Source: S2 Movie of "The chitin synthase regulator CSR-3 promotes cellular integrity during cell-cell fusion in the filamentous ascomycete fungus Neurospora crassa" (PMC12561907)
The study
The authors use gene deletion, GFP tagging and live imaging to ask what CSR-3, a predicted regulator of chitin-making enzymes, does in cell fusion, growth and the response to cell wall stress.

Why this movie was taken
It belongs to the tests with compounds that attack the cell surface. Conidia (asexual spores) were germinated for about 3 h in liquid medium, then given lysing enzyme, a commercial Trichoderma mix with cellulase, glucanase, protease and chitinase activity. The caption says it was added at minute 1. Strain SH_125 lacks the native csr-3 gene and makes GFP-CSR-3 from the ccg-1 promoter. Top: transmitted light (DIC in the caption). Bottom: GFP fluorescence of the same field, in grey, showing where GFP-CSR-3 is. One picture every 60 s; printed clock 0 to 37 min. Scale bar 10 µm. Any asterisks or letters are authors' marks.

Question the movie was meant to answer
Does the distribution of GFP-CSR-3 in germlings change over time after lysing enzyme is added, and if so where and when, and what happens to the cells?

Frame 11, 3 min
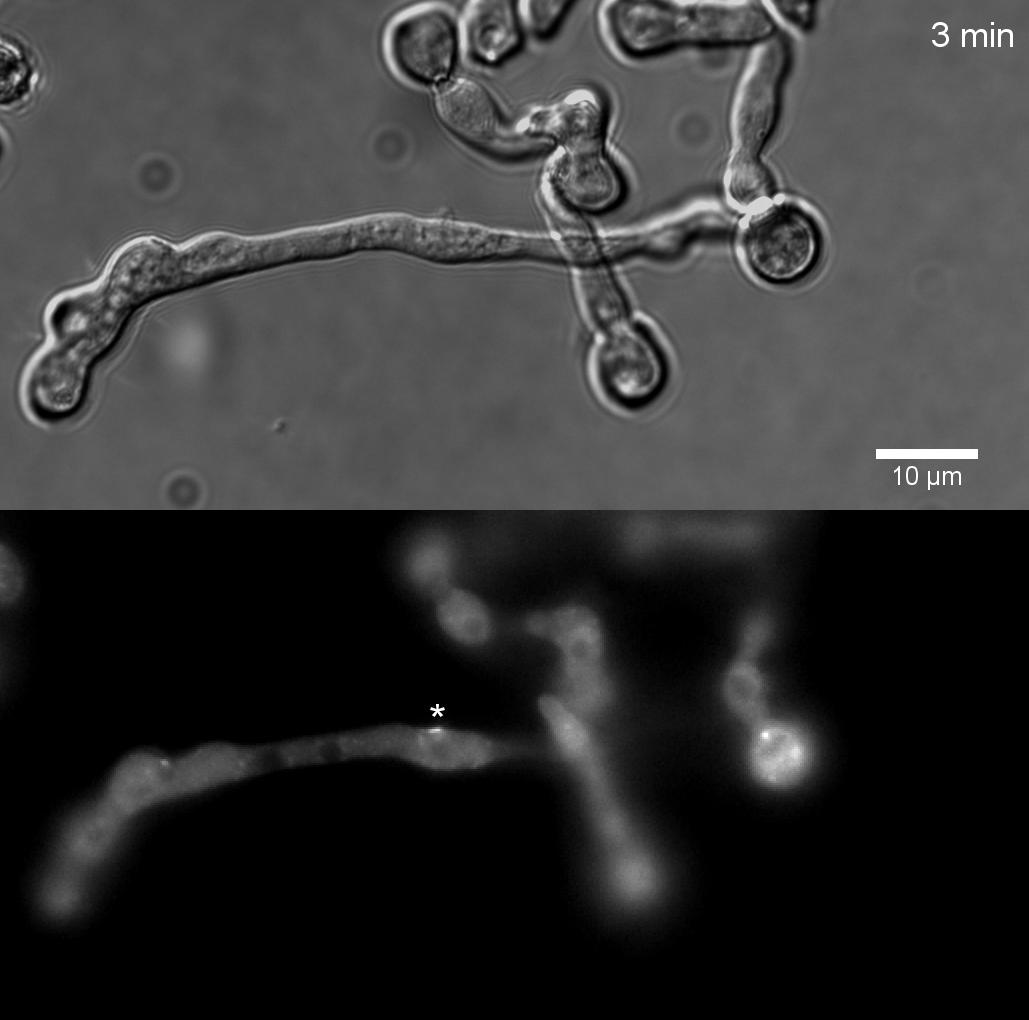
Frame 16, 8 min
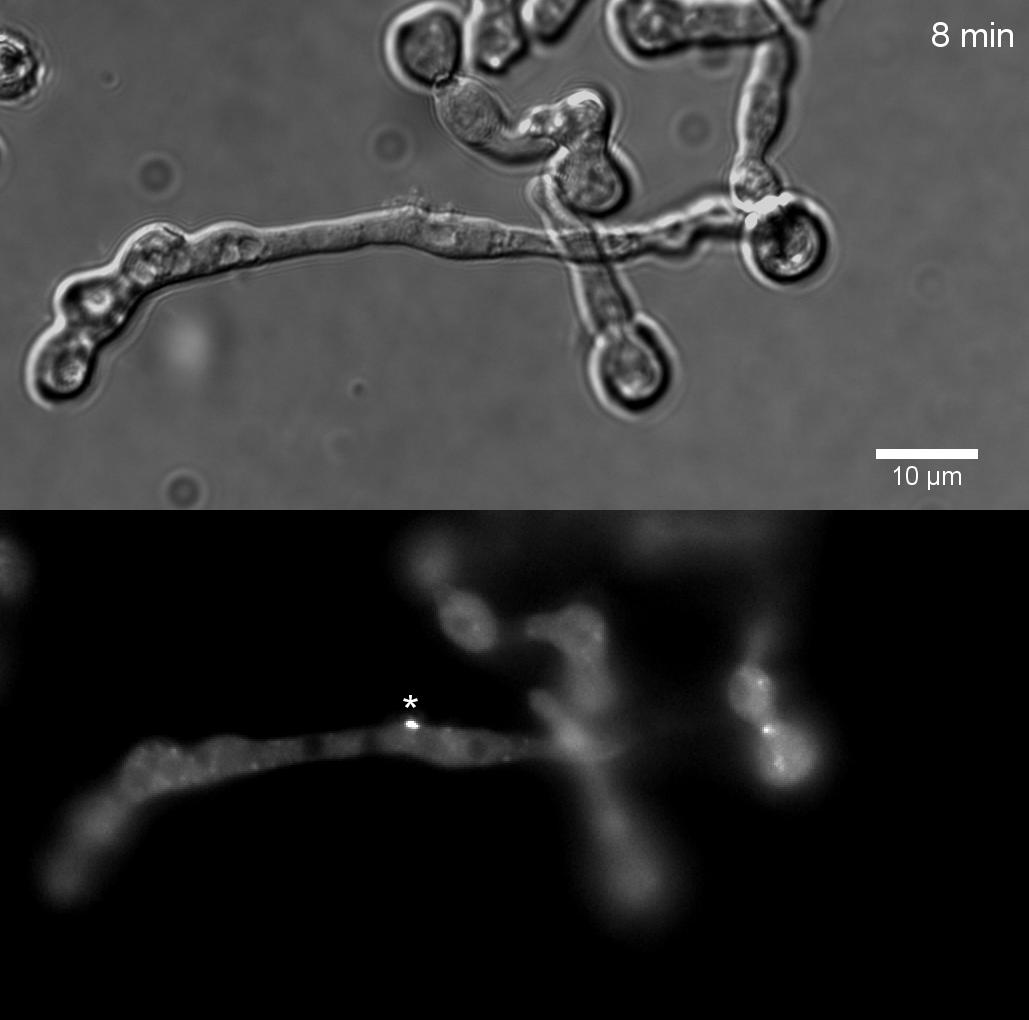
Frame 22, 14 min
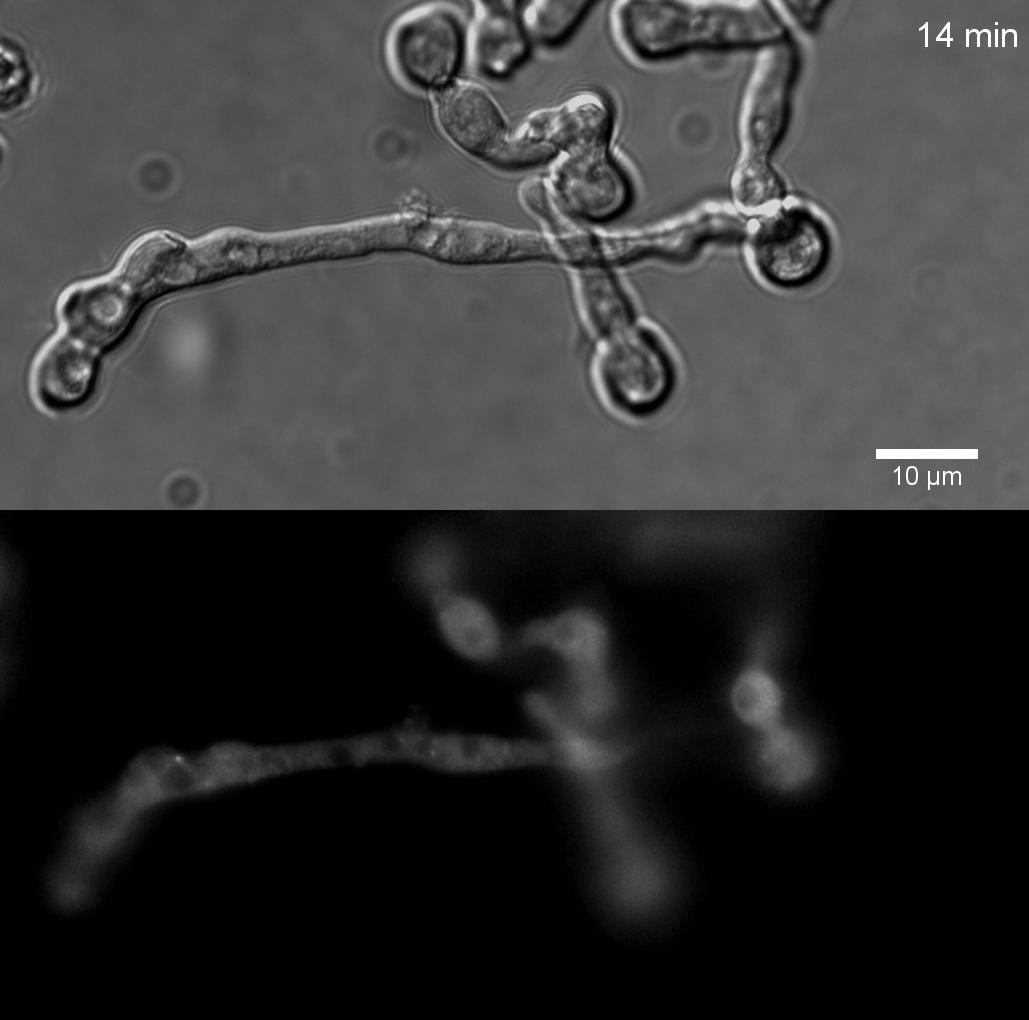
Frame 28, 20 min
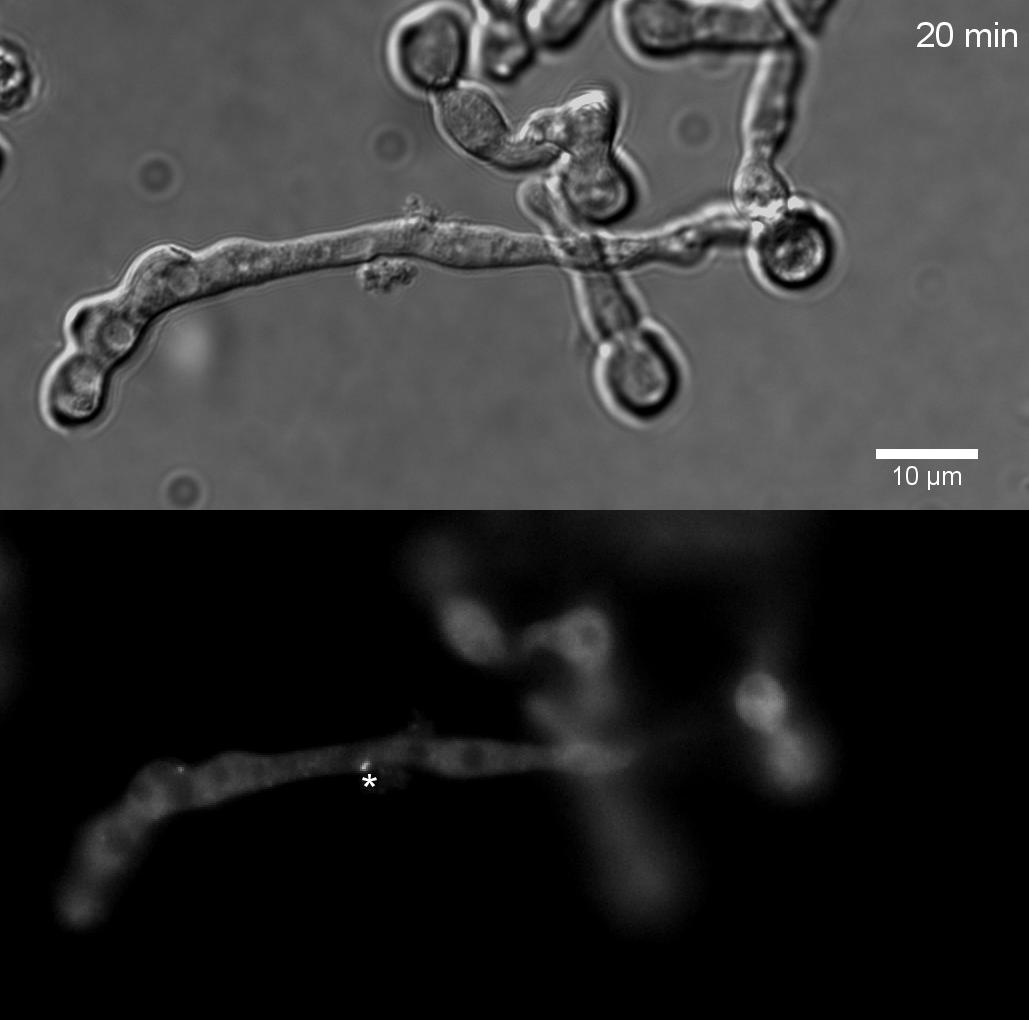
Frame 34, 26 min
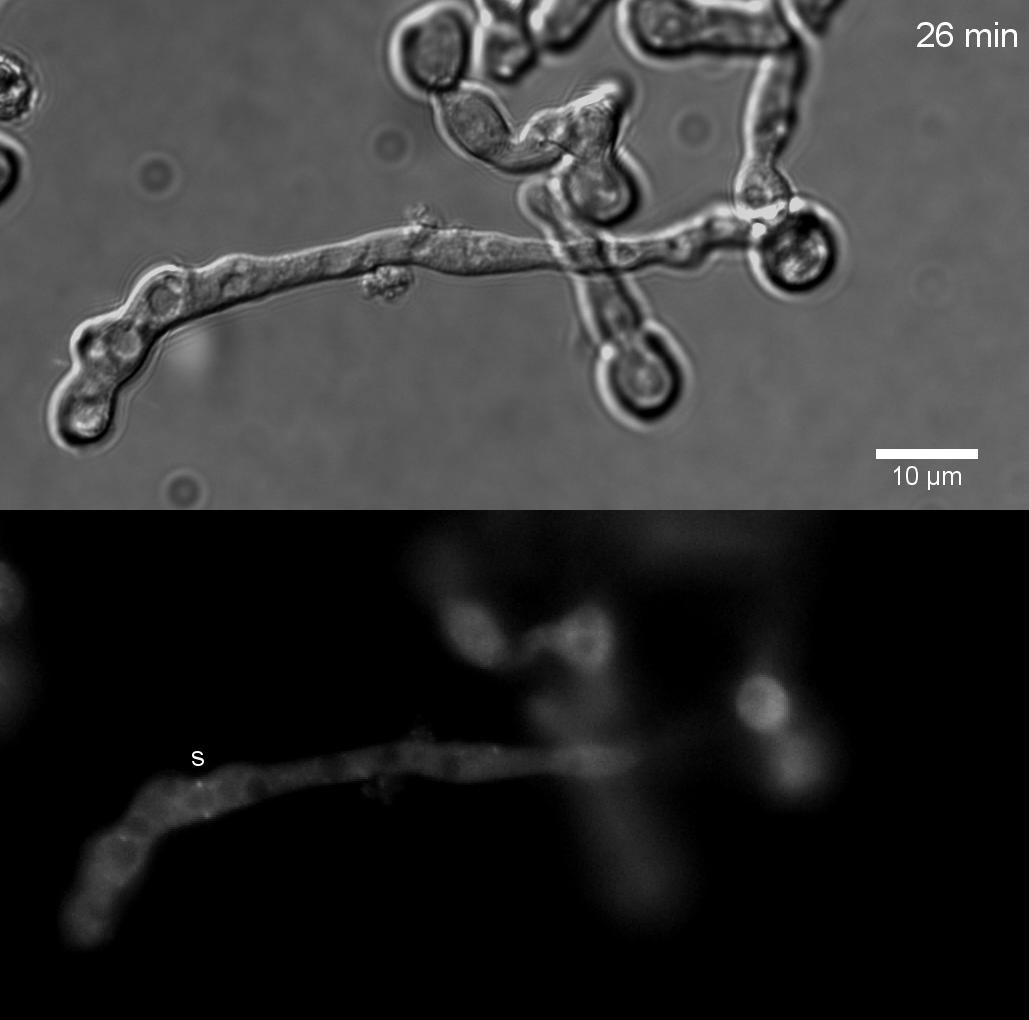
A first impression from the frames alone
CSR-3 gathers within a minute in a small surface patch wherever material is expelled, three times in one cell. Seen: patches appear at 3, 5 and 15 min, each in the same minute as a tuft or clump outside the wall at that place. They fade after about 5, 7 and 8 min and never spread along the surface. Inference: the cell detects each breach locally and draws on existing cytosolic CSR-3, since a minute is too short for much new synthesis. A general wall stress signal should instead give a broad rim. The three-fold pairing makes chance debris unlikely. It is not known whether calcium entry, membrane tension or exposed membrane is the trigger, or whether chitin is made there.

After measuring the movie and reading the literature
Wall-repair protein gathers briefly at each leak
In one fungal germ tube attacked by wall-digesting enzymes, a regulator of chitin-making enzymes gathered at all three clear leaks, seen in the same one-minute picture as each leak, and faded within about ten minutes, as the source paper itself reports.

Limits first. This is one cell, photographed once a minute. Whether CSR-3 arrives before or after the membrane opens, what calls it, and whether it makes chitin there are untested, and no free-GFP control is available in the movies.

A fungal germ tube is held together by its wall. When a wall-digesting enzyme mix is added, this tube expels clear clumps at three places, and at 3 of 3 GFP-CSR-3, a regulator of chitin synthases, forms a bright patch in the frame where the clump first appears: 3, 5 and 15 min. Patch brightness above surroundings goes from -23 to 123, -4 to 132 and 16 to 159. The outline moves outward at sites 1 and 2 in the matching frames, much more than at control positions. The first onset follows a focus change and is the weakest.

The patch is not simply leaked cytosol: the clumps glow faintly and persist, while the patch is brighter, sits at the tube edge and disappears. Bleaching is far slower.

Several results limit the wording. Two persistent bright spots, on the neighbouring cell and at the conidium neck, have no visible tuft, and one is there by the 1 min frame; so 3 of 5 such spots have a leak. Two thin whiskers at the left end have no patch, though they may not be leaks and fluorescence there is often blurred. The fade is uneven: site 2 brightens as its tuft grows, and site 3 dims and re-brightens, partly through focus. 'Wherever material is expelled' therefore means these three clumps, and a patch alone does not prove a leak.

Local recruitment of existing protein is a reasonable inference, not something seen.

Most importantly, the paper reports this. Fig 4 is this same cell, with the three leaks and the recruitment and release marked. The text says the protein gathers at injured areas and leaves after some minutes. S8 and S4 Table give counts: 38% puncta and 20% tip signal with enzyme, about 1% each with solvent. The Discussion proposes posttranslational translocation and raises membrane damage and calcium. Tomatine gives a transient tip response. The one other movie shows no leaks. Related work covers calcium-dependent PEF1, stress-driven Chs3 and laser-wound Exo70. The finding is real but already published; only the uneven time course at one site is left, and it is insecure.

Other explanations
1. Cytosolic GFP simply pooling in the leak. For: clumps glow faintly; no free-GFP control. Against: the patch lies at the tube edge, is several times brighter than cytosol, and fades while the clump stays. About 0.07.
2. Recruitment comes first, at thinned wall that later ruptures. For: 1 min sampling cannot exclude it; leakless patches exist. Against: no patch at the three sites in the frame before. About 0.15.
3. Focus or field change. For: real before frame 11 and at 16-19 min. Against: the 5 and 15 min onsets have no such jump. Below 0.03 for the patches themselves.
4. Septum or septal plug. For: a fluorescence step across the tube near sites 1-2; CSR-3 is known at septa and plugs. Against: the patches are on the lateral edge, and site 3 is on the opposite side. About 0.05 for the three sites; likelier for the conidium-neck spots.
5. Chance debris. Against: matched positions and persistent attachment. Below 0.02.

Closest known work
Nearest: PMC12561907 (source; opened): same cell, same three leaks, same posttranslational reading. Left over: only the minute-by-minute curve, including uneven fading at one site.
PMC13232526 (opened, passages): Candida Pef1 and, as cited there, Neurospora PEF1 are rapidly recruited to disrupted membrane with calcium; different protein, drug-wide damage.
PMC9603707 (opened, passages): yeast Chs3 accumulates at the plasma membrane on wall stress; the Skt5 homologue Chs4 helps anchor it; not a single wound.
PMC13564130 (opened, passages): laser wounds in budding yeast recruit Exo70 locally; same principle, different factor.

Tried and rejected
Overlay, repeated frames, focus jumps, leaked GFP and septa were considered as sources of the three patches; none explains them. A whole-field spot census recovered all three patches, and also tuftless spots that count against exclusivity. The left end was searched for leaks without patches: two thin whiskers, undecided. An axial cytosol profile to look for sealing between compartments was too confounded by focus and vacuoles. Whole-field registration drifted at late times, so patches were followed locally. The first, wider DIC window missed the site 1 tuft at frame 11; the tighter one found it.

